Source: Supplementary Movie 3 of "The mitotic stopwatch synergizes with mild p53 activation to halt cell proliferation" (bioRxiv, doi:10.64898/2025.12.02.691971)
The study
The authors use a CRISPR/Cas9 screen and live imaging in human RPE1 cells to study the mitotic stopwatch, a pathway that monitors how long cells spend in mitosis and acts through USP28, 53BP1 and p53.

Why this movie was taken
It follows up one screen gene, ATP1A1, the catalytic subunit of the plasma membrane Na+/K+-ATPase. All cells are labelled USP28Δ (no stopwatch). Three rows, three example cells each: no gRNA + DMSO (top); ATP1A1 inducible knockout, 3 days, + DMSO (middle); no gRNA + 10 nM ouabain, a Na+/K+-ATPase inhibitor, 24 h (bottom). Green: CEP192-mNeonGreen, centrosomes. Magenta: SiR-tubulin, microtubules. Spinning-disk confocal, maximum projections of z-sections 2-5 (2.8 µm steps), every 8 min. Printed clock: -8 to 56 min relative to spindle assembly. Scale bar 10 µm. Text at right and yellow arrowheads in selected frames are the authors' annotations. The file has repeated frames.

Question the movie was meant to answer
How do centrosomes and microtubules behave through mitosis when the Na+/K+-ATPase is removed or inhibited, compared with control?

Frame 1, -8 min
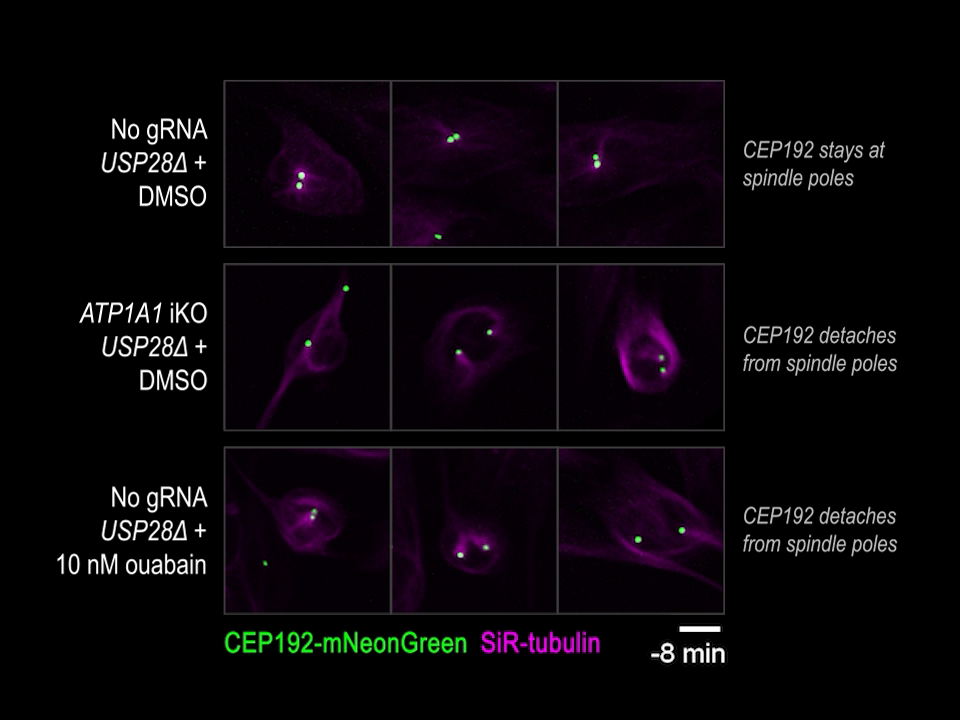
These RPE1 cells are about to build spindles, and each has already duplicated its centrosome, so CEP192 marks two foci. CEP192 is a scaffold in the pericentriolar material; in other work it recruits Aurora A and PLK1, which drive γ-tubulin accumulation and microtubule nucleation at mitotic entry. Normally the two centrosomes move apart, and motors and crosslinkers such as dynein and NuMA keep them tethered to the focused spindle poles. The Na+/K+-ATPase pumps sodium out and potassium in, setting the ionic composition and volume of the cell. The experiment asks whether losing that pump, by ATP1A1 knockout or ouabain, disturbs the tether. Deleting USP28 removes the stopwatch, so its arrest should not confound the comparison.

No cell has a bipolar spindle yet. The control cells hold their centrosomes close together, with faint microtubules around them. In most pump-deficient cells the centrosomes are further apart, and microtubules curve around a dark, probably still intact nucleus. One knockout cell keeps one centrosome beside the nucleus while the other lies far out in a thin process, suggesting weak nuclear anchoring before mitosis. Separation alone is not abnormal, since prophase timing varies, and detachment from poles cannot be judged until spindles form.

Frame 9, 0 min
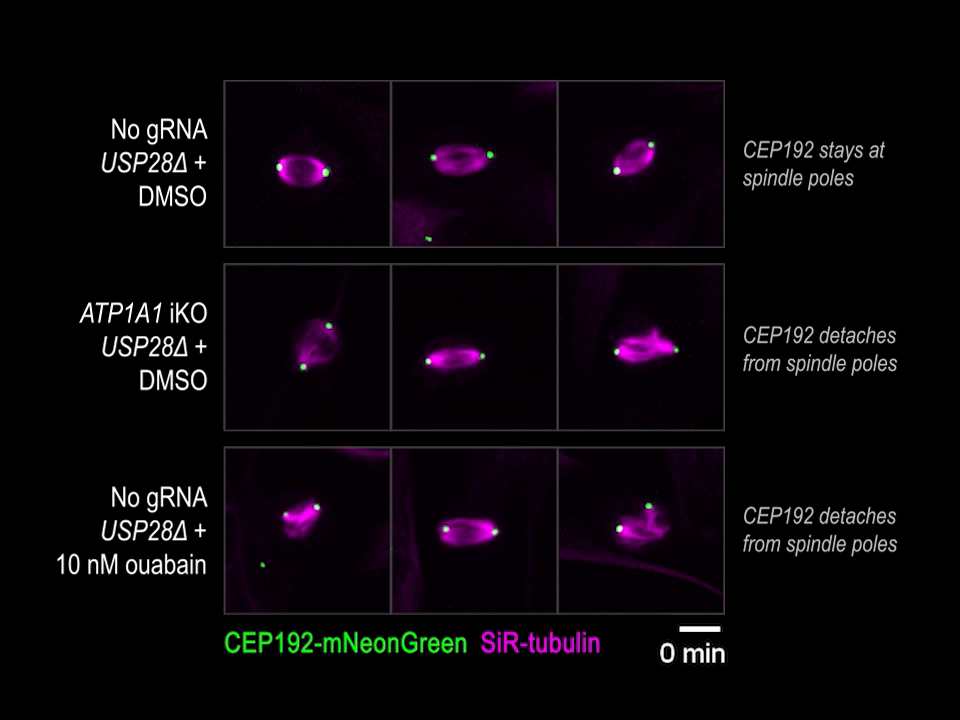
All nine cells have entered mitosis and replaced their interphase microtubules with spindle arrays, so the nuclear envelope has probably broken down. The control centrosomes, side by side 8 min ago, now sit at opposite poles of compact, fusiform spindles. Kinesin-5 sliding antiparallel microtubules probably drove that separation, while dynein and NuMA focused the poles around the centrosomes.

Pump-deficient cells can also begin building spindles, and most of their CEP192 foci are still at or near poles. The knockout centrosome that lay far out in a process now caps one end of its rounded, faint array, so its earlier position did not prevent capture and is weak evidence for an anchoring defect. Organization is already uneven, however. One knockout spindle has a side projection. The left ouabain cell has both centrosomes on the same side of a stubby array whose bulk bulges away from them, and the right ouabain cell holds a centrosome off to the side on a narrow microtubule bundle. These could be early pole-focusing faults or unfinished assembly; clear detachment is not yet visible. Because the clock is aligned to spindle assembly, the shared timing does not show equal assembly rates.

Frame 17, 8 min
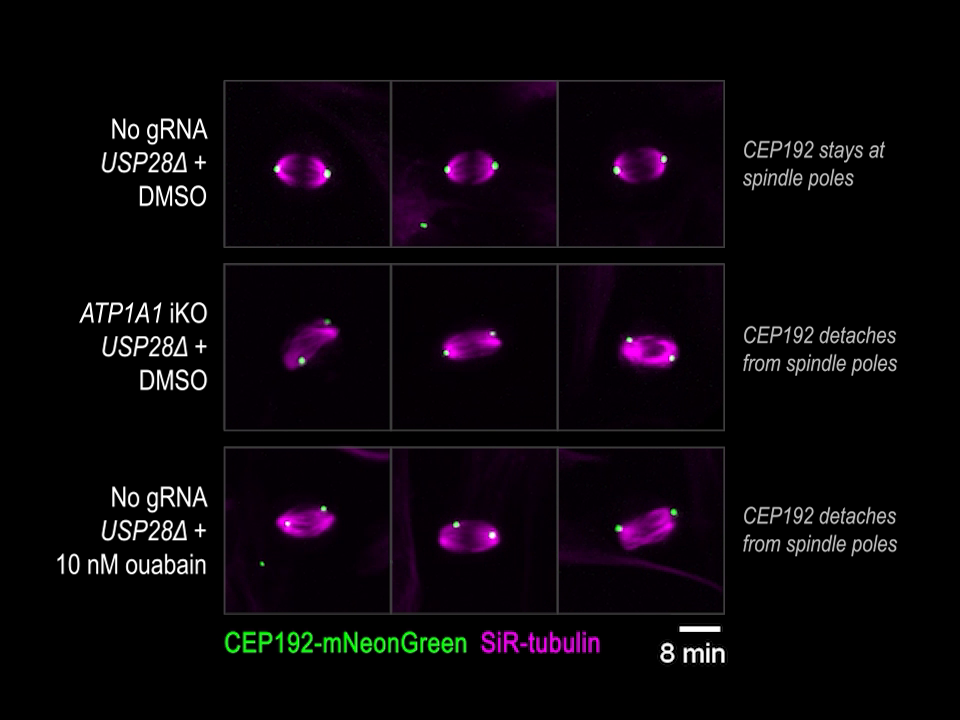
The control spindles are now compact and symmetrical, with a tubulin-poor central band where chromosomes are probably aligning. CEP192 stays at the tips, so their centrosomes and poles remain coupled.

In pump-deficient cells, that coupling is starting to fail while the spindles remain bipolar. In the middle knockout and middle ouabain cells, a centrosome that sat at the pole 8 min ago is now on the spindle's shoulder, with microtubules extending past it. Other cells hold centrosomes at the corners of blunt poles. Spindle tilt could place a focus inside the outline, but would not easily explain these sideways shifts. Bipolarity persisting suggests that chromosome- and augmin-generated microtubules, sorted by motors, can support the spindle; the weak point is probably the centrosome–pole link and pole focusing. How altered ions or volume might cause this is not shown.

The knockout side projection and the ouabain cell's narrow bundle have merged into bipolar arrays, so those were at least partly unfinished assembly.

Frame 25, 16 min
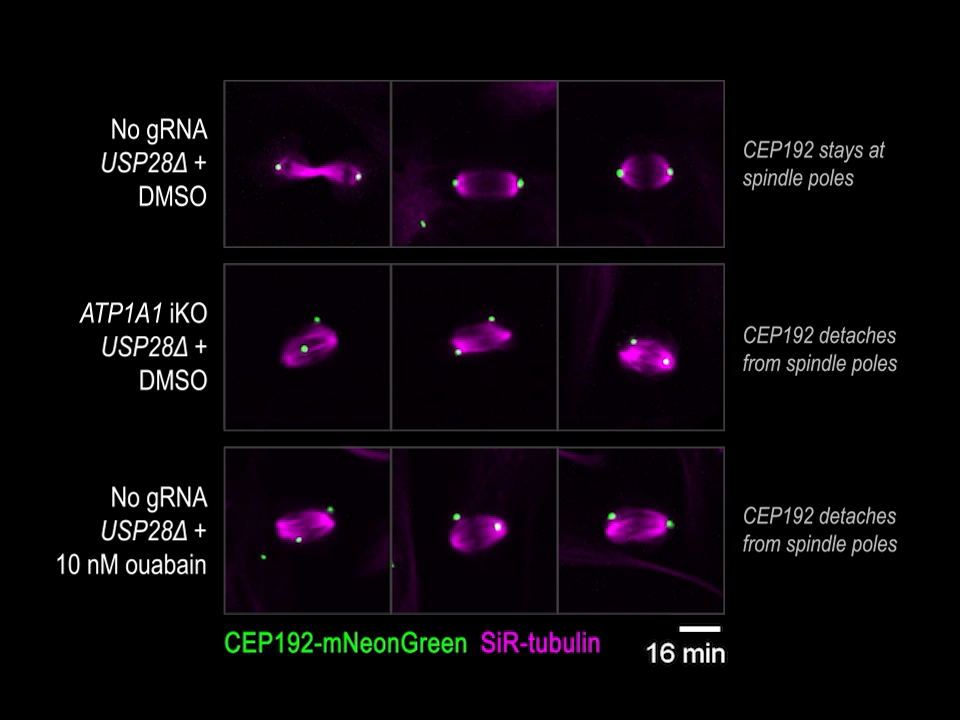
The pump-deficient cells are now losing centrosomes from their poles, while the controls move into chromosome segregation with theirs still attached. One control spindle has elongated in anaphase and another has narrowed into a central spindle bundle, probably as the cleavage furrow closes. CEP192 stays at the ends of both, so the normal tether survives anaphase forces.

In the left and middle knockout cells and the middle ouabain cell, a centrosome has moved from the spindle's edge to just outside its body, still joined to it by fainter microtubules. In the left ouabain cell, a centrosome has shifted from the pole to the flank. Each focus remains compact, favouring failed attachment over fragmentation, and the fainter microtubules suggest that what gives way is the link to the focused pole, probably not nucleation. Cortical dynein pulling on astral microtubules could drag weakly held centrosomes away, but this is a guess.

The spindles remain bipolar without centrosomes at their poles, supporting centrosome-independent maintenance. No pump-deficient cell has visibly entered anaphase, hinting at delay, perhaps through the spindle checkpoint, though one control is also still in metaphase.

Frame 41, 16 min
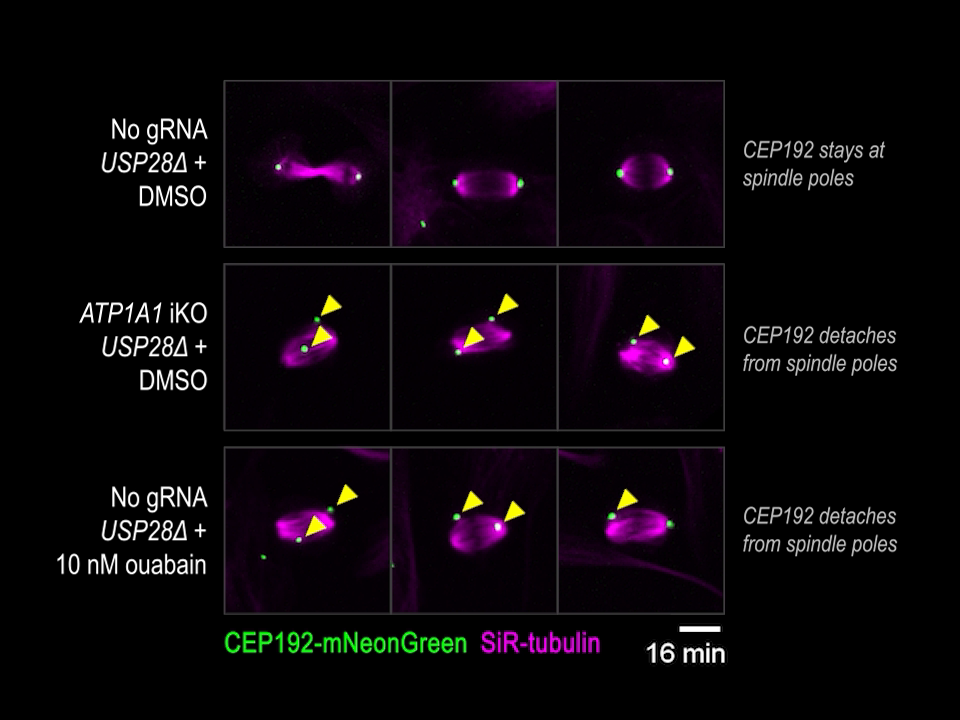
The cells have not moved on: this is the same time point, held while the authors mark the displaced centrosomes. The arrowheads pick out 11 of the 12 centrosomes in pump-deficient cells, sparing one in the right ouabain cell that still sits at its pole. Both ends of most of these spindles are therefore judged affected, more than I counted earlier.

The evidence is uneven. Foci outside the spindle body, such as the upper ones in the left and middle knockout cells, are plainly displaced from the poles. Foci overlapping the spindle, as in the middle ouabain cell, could lie above or below it, or at a tilted pole, because the projection collapses depth.

Knockout and ouabain give the same defect. Since ouabain blocks pumping without deleting the protein, lost ion transport is a likelier cause than loss of a structural role for ATP1A1. Signalling by ouabain-bound pumps is a real alternative for that row: in RPE cells, 100 nM ouabain separated the centrosome from the nucleus, through ERK1/2 and reportedly at doses that spare pumping (PMC5560699).

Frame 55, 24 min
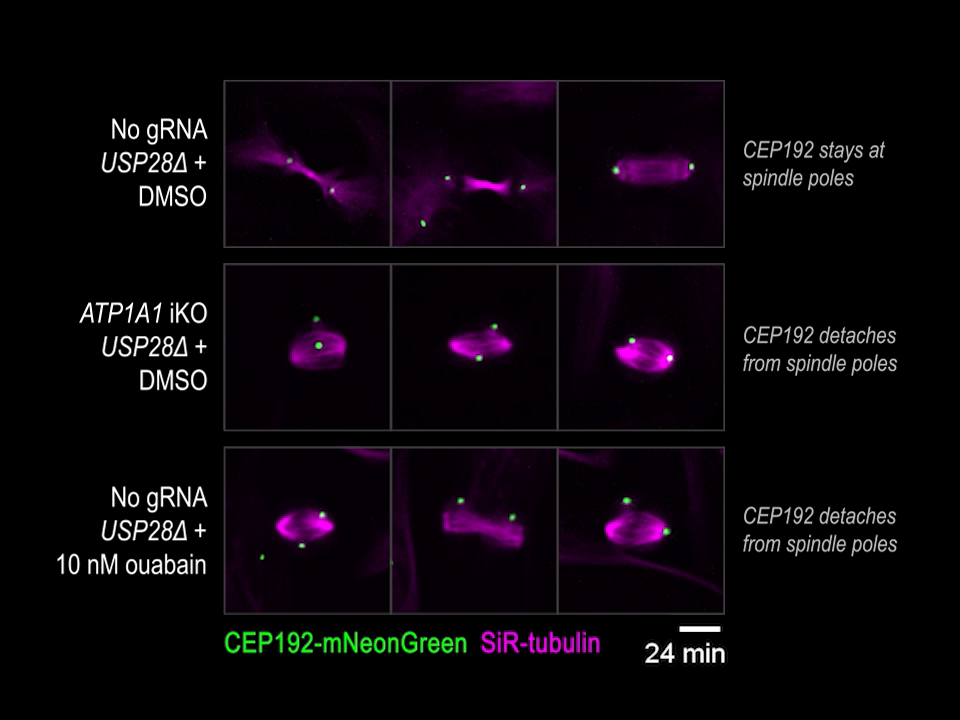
The spindle of the middle ouabain cell is now elongating in anaphase with both centrosomes stranded off the same flank, so chromosome segregation can probably begin without centrosomes at the poles. Sliding of antiparallel microtubules in the midzone probably drives this elongation. One of its foci overlapped a pole 8 min ago and now lies outside the spindle body, joined only by fainter microtubules, which strengthens the case for true detachment.

The middle knockout cell's lower centrosome has slipped from a pole to mid-flank, yet both spindle ends taper. This shifts the emphasis away from pole focusing: here the centrosome–pole link fails while motors can still gather microtubule ends. In other work, losing the centrosomal protein CEP215 or its motor partner HSET detaches centrosomes, and pole focus survives when part of CEP215 is removed, whereas NuMA loss also splays the poles (PMC4802056); this cell looks more like the former. The right ouabain cell is losing one centrosome while the other stays at its pole, so the two links fail independently.

All three controls have now passed anaphase onset, one already rebuilding interphase-like arrays beside its intercellular bridge. Five of six pump-deficient cells still have metaphase-like spindles, strengthening the hint of delay, though the sample is small.

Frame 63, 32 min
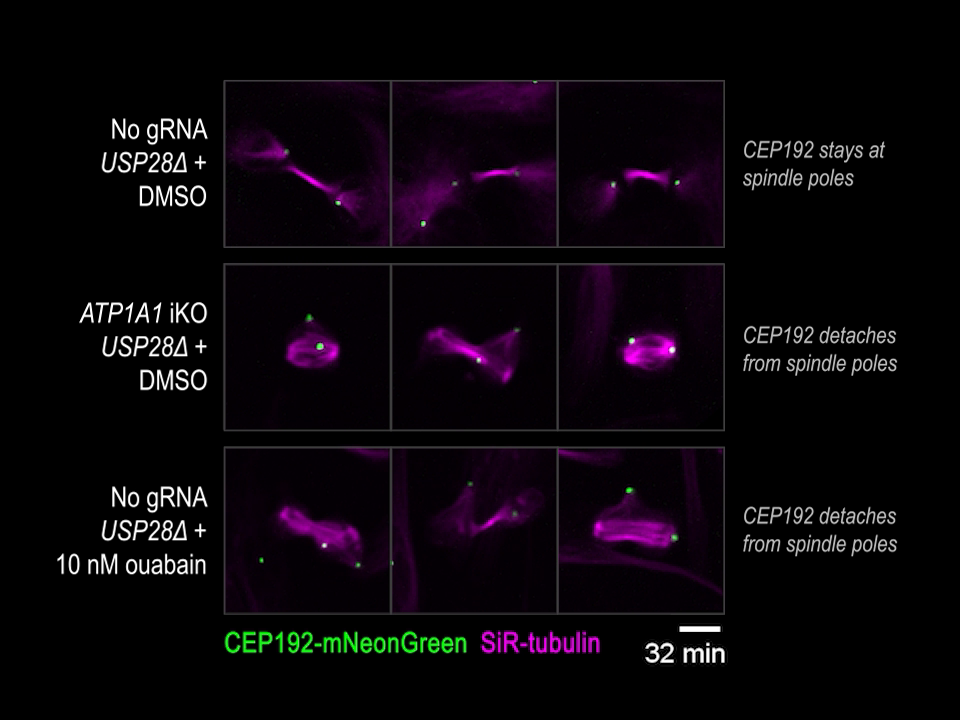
Detached centrosomes are not blocking mitotic exit: four of the six pump-deficient cells have now passed anaphase onset. The middle knockout and the left and right ouabain spindles have just elongated, and the middle ouabain cell has compacted its midzone into a narrow bundle, probably as the furrow closes. That makes the delay modest in these cells, though two knockout cells still hold metaphase-like spindles while all three controls have intercellular bundles.

The stranded centrosomes remain active. Microtubule fans now run from several foci toward the spindle, most clearly in the right ouabain cell, and in the middle knockout cell one makes a second, splayed tip at one end. The pole link fails, but nucleation probably persists.

Detachment may also upset inheritance. The middle ouabain cell has one centrosome on each side of its bundle, but the middle knockout and left ouabain cells hold one near the midzone and one toward a single end, so both could enter the same daughter.

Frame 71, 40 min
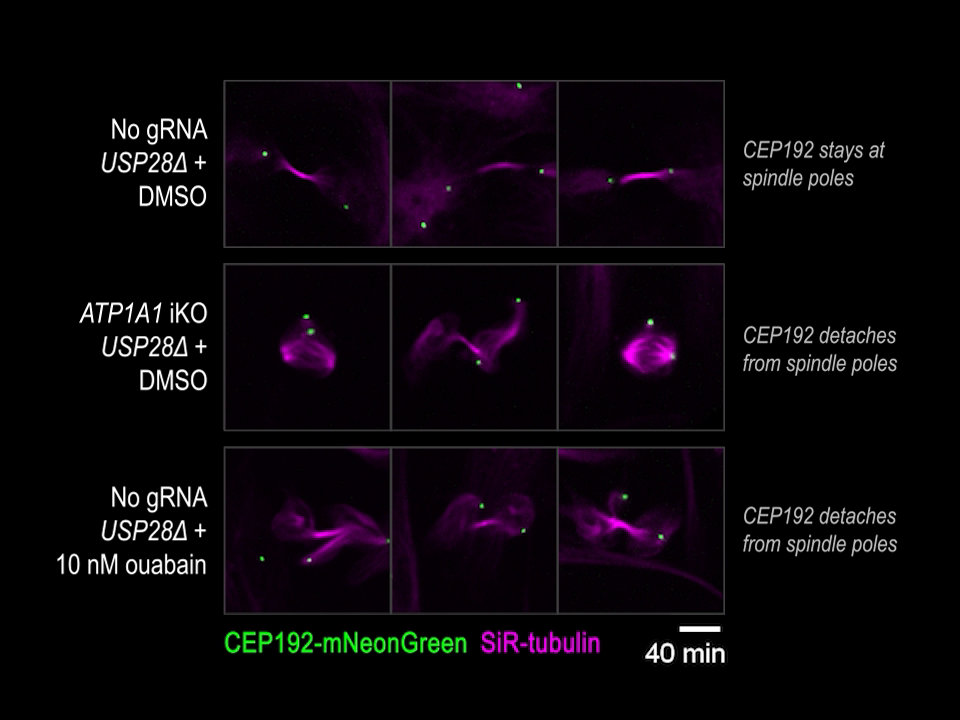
Two ATP1A1-knockout cells are still holding metaphase-like spindles at 40 min, at least 16 min after all three controls had entered anaphase, so "modest delay" does not fit every cell. In the left one, the focus that overlapped the spindle has come clear of it, leaving both centrosomes off the same flank while the spindle stays bipolar. In the right one, a centrosome has moved from a corner to mid-flank on a short microtubule stalk while its partner stays at the pole, again showing that the two links fail independently.

The other pump-deficient cells are reorganizing for exit, with narrowed midzone bundles probably reflecting furrow closure. Stranded centrosomes organize or capture microtubules: curved bundles reach them in the middle knockout and right ouabain cells, and a bright one in the left ouabain cell. In the middle knockout and left ouabain cells both centrosomes now associate with one daughter's array, strengthening the case for unequal inheritance; the other daughter still has microtubules, probably nucleated elsewhere. Cell boundaries are unlabelled, so this is not proven.

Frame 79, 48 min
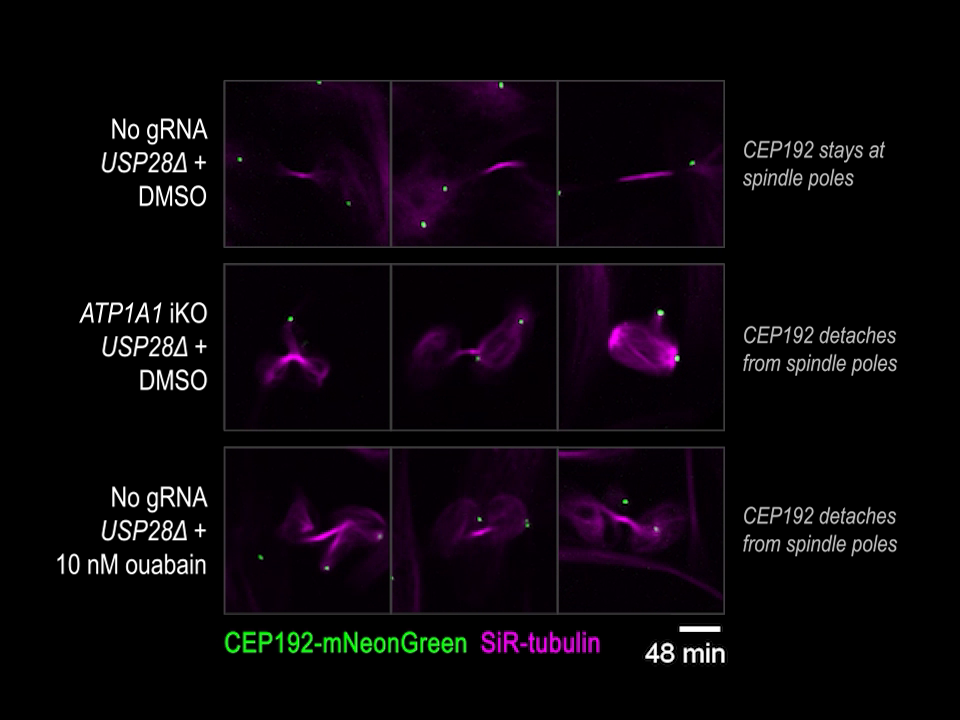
The left ATP1A1-knockout cell has finally left metaphase. Within 8 min its spindle has become a bent array with a bright central bundle and two curled ends, so its long delay ended in rapid anaphase rather than permanent arrest. A microtubule stalk still links that array to one displaced centrosome. The second focus is still there beside the base of the stalk but is much dimmer, probably because it lies partly outside the sampled planes. The right knockout spindle has lengthened, probably entering anaphase, with one centrosome at a pole and the other further out on its stalk.

In the middle knockout and ouabain cells, microtubules now curve around dark ovals, probably reforming nuclei. The middle knockout strengthens the case for unequal inheritance: both centrosomes lie with one daughter, one beside the bridge, while the other daughter builds an array without a visible focus. The middle ouabain cell is less clear than I suggested, because one focus now sits in the cleft between daughters. Its other focus has become two dots, perhaps centrioles disengaging, as in normal mitotic exit.

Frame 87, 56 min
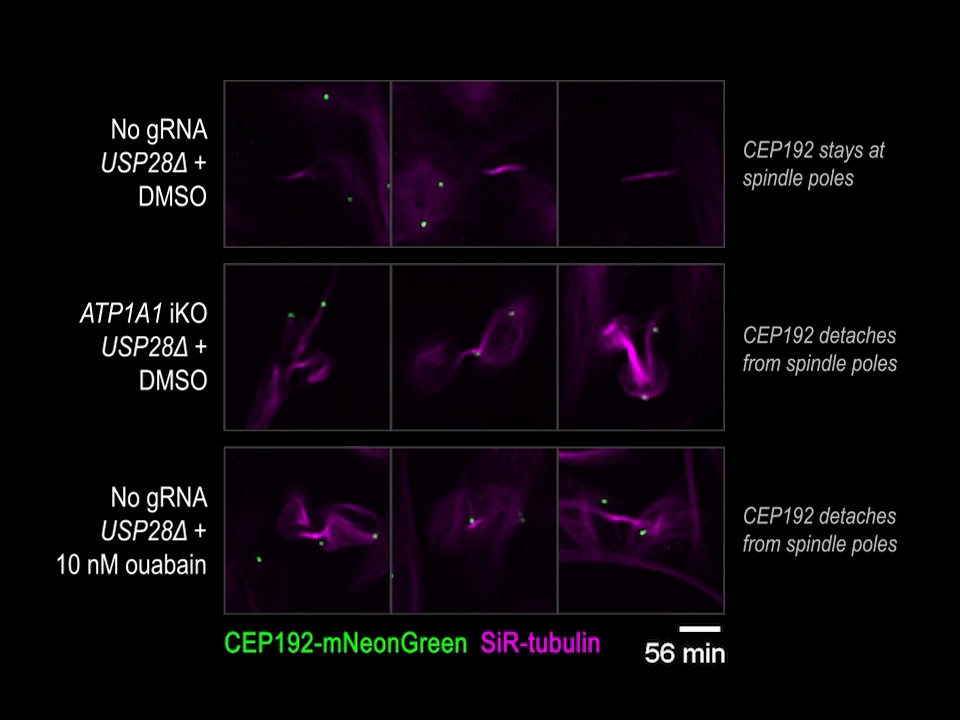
The last ATP1A1-knockout holdout has now left metaphase, so all six pump-deficient cells have passed anaphase onset: losing the pump delays division here without arresting it. Within 8 min the right knockout's barrel became a thick, bent central bundle, probably as anaphase ran into furrowing; it has no interphase-like array yet, so its exit is unfinished. One centrosome still caps the lower end, while a microtubule arm from that same half reaches the displaced one. The opposite end is bright but has no visible focus, so both centrosomes may enter one daughter, as in the middle knockout and the left ouabain cell, where one focus lies by the bridge and the other at the far side of the same daughter.

In the left knockout, both foci are bright again, one of them on a long microtubule-rich process, so the dimming 8 min ago was not loss.

Inheritance is not always unequal. In the right ouabain cell, the two foci seem to lie toward opposite daughters, one near the bridge end, although the displaced one sits beside the bridge without an obvious array. The middle ouabain cell's cleft focus has moved onto the bridge, though centrosomes can occasionally visit bridges in normal divisions (PMC2893098). Control bridges are thinning or dimming, consistent with maturation towards abscission.

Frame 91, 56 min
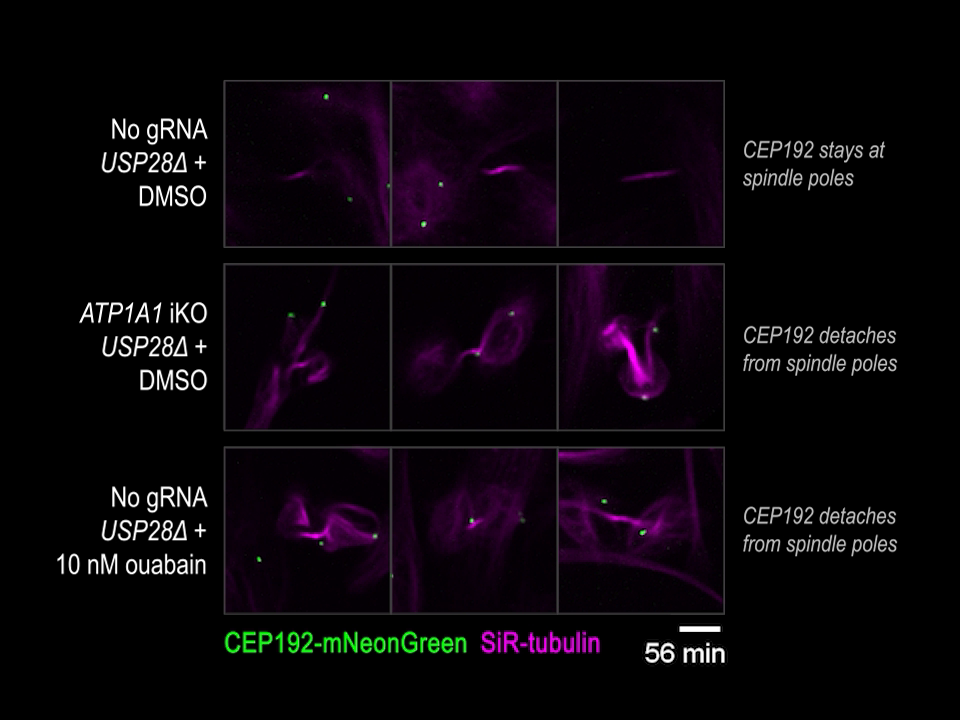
The cells have not moved on: this is the same 56 min time point, held at the end of the movie, so it adds no new step in division or centrosome movement.

Taken together, the movie shows that cells lacking pump activity build bipolar spindles, lose the centrosome–pole link from about 8 min, and still enter anaphase, sometimes late. Knockout and ouabain agree, which points to lost ion transport, but the movie measures neither ions, volume nor the tether proteins, so the route from pump to pole remains open. Whether daughters that seem to inherit two or no centrosomes keep that imbalance also lies beyond this recording.

